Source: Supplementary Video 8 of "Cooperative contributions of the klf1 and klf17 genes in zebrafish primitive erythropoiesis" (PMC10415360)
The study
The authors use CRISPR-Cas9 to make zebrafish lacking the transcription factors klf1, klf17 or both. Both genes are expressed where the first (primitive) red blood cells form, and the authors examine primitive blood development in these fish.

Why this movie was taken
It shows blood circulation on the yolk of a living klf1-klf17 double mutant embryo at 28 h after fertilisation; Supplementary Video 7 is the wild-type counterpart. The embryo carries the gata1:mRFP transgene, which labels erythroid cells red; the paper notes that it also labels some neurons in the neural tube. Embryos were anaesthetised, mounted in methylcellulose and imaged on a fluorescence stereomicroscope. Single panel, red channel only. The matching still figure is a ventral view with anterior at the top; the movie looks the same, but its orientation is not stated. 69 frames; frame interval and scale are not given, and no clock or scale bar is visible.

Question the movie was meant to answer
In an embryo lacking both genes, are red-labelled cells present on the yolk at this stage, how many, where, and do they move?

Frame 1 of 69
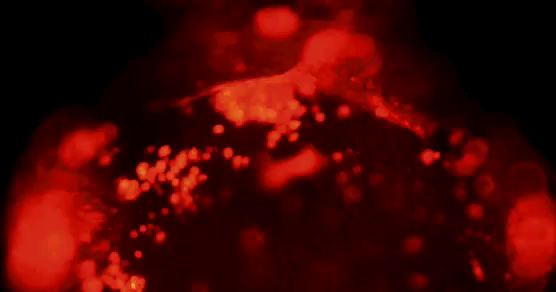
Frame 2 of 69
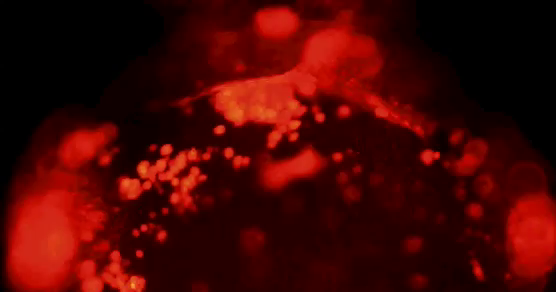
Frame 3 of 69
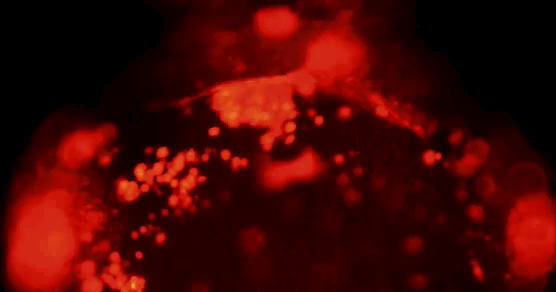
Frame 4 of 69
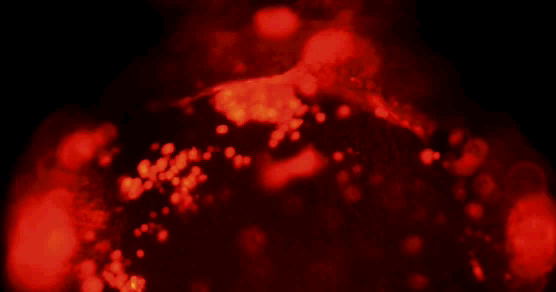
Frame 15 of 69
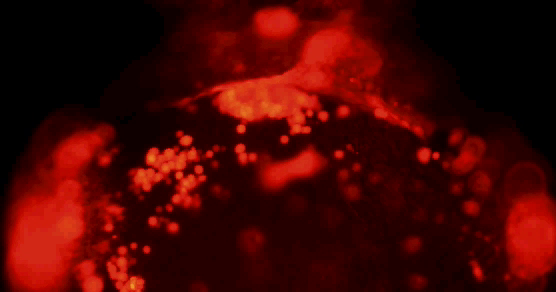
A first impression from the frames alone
A cell stays fixed while its in-focus neighbour, starting in contact with it, is carried away, so some cells look held rather than stranded in still plasma. Seen: the two cells start about one diameter apart at similar sharpness. By the end the rounder one has moved roughly two diameters toward the midline and heart, while the small one keeps its place beside the fixed core. Dim, blurred cells also drift forward on the midline side of the core, so moving plasma probably lies on both sides of it. Inference: simple stagnation fits poorly, and adhesion to yolk or vessel wall, or lodging in a surface groove, fits better. Established: erythroid Klf factors control membrane-skeleton and adhesion genes, so abnormal stickiness is plausible, but the cause is not shown. Fixed cells may also occur in wild type.

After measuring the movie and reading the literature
Some blood cells stay put while neighbours drift
In one zebrafish embryo lacking two blood genes, a few red-labelled cells on the yolk stay fixed to the tissue while a cell beside them drifts away, but the one normal embryo filmed also has fixed cells beside moving ones, so this is not evidence of mutant stickiness.

What could not be tested comes first: whether mutant cells are held more often than normal cells. There is one embryo per genotype at this stage, the wild-type field is too crowded to track, and no movie records depth, vessel wall or plasma flow. Crude fixed-spot counts were higher in the mutant (28 of 73 against 10 of 107 tracks; 35 of 91 against 31 of 160 spots), but they mix body texture with blood cells and are not a fair comparison.

At 28 h the first red cells have just begun moving over the yolk toward the heart. The pixel observation holds for the one pair named. The small cell stays within 2.5 px of its tissue-predicted place in 69 of 69 frames; five moving cells do so in 4-23 of 69. Its residual after tissue drift is 0.9 px, and its distance to the core stays 22.4-23.4 px. The rounder neighbour, about 11 px away at first, moves (+17.1,-7.4) px and the gap reaches 21.7 px. The small cell shares the core's beat motion (r=0.91; round cell 0.60). Core spots hold in 69, 68 and 45 of 69 frames, the last in a crowded spot. On the medial side one defocused cell drifts from (209,200) to (242,170). Stagnation of the whole neighbourhood therefore does not fit; 'held or lodged' does, with cause unseen.

The step toward abnormal stickiness lacks support, because the wild-type embryo also has fixed cells. Three clump spots hold in 68, 67 and 68 of 68 frames, against 2-14 of 68 for six moving cells. A fourth, a round cell in the path of the stream at (413,156), scores only 45 of 68 because passing cells disturb the peak, yet its kymograph is a continuous fixed band with moving cells running up to it (by eye). The three clump spots lie at the stream's edge and might be outside the lumen.

The source paper reports that circulation starts in both genotypes and that mutant yolk cells are fewer; it mentions no fixed cells, speed or adhesion. Fig 3F,G appear to show the same embryos with clumps in similar places, by eye only. Fig 1 and Fig S3 show later stages. The nearest other paper opened links Klf1 loss in mouse erythroblasts to motility genes and actin protrusions, which is plausibility only. Searches covered open titles and abstracts and found no account of held yolk cells.

Verdict: real in this embryo, also present in the normal one, most likely an ordinary feature of early yolk flow; low interest as a mutant phenotype.

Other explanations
(1) Mutant-specific stickiness, about 5%. The needed test, fixed fraction per genotype over several embryos, cannot be run: one embryo each, wild type too crowded to track. For: reduced band3. Against: fixed cells in wild type; sptb unchanged and no adhesion gene measured. (2) Fixed cells outside the lumen or not free erythroid cells (e.g. macrophages with engulfed red cells, other labelled cells), about 15%. For: small cell elongated, core irregular. Against: brightness like flowing cells, located beside the flow path. Second marker needed; none available. (3) Whole-region stagnation, about 3%: moving neighbour and medial cell speak against it. (4) Tracking or focus artefact, about 2%: 69/69 hold against 4-23/69 for moving controls.

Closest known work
Nearest opened: PMC10415360 (source): same embryos, reports circulation and cell number; what is left is only that some cells stay fixed, in both genotypes. PMC12669967 (opened, keyword passages): Klf1-null mouse erythroblasts misregulate motility and cytokinesis genes and make F-actin-rich protrusions; cultured/fetal-liver mouse cells, not adhesion in flow. PMC5054008 (opened by keyword; no match for adhes/stuck/static/stop): red-cell motion in the zebrafish caudal plexus, another vessel. Not opened, abstracts only: PMC5220011 (erythroblast-macrophage association, mouse), PMC3660455 (human erythroblast alpha4beta1 adhesion). From memory only, a lead: a zebrafish metalloprotease (Adam8) report on release of erythroid cells at circulation onset; title search did not find it.

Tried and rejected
Fixed counts by patch matching (35 of 91 spots mutant, 31 of 160 wild type) and by linked tracks (residual <=2 px, 28 of 73 mutant, 10 of 107 wild type). Taken at face value both favour a higher mutant share, so they run against my reading; I do not use them because many hits are heart, thread or body-wall texture, the wild-type has far more flowing cells in the denominator, the +/-5 px search clipped the wild-type shift, and links jump in dense flow. Free tracking of the wild-type (413,156) cell failed (captured by a passing cell); the hold test gave 45/68 and the kymograph a fixed band. Mutant spot (182,164) lies in a moving clump and was dropped. A second medial dim seed merged with the first. Absolute speed not given: frame interval unknown.

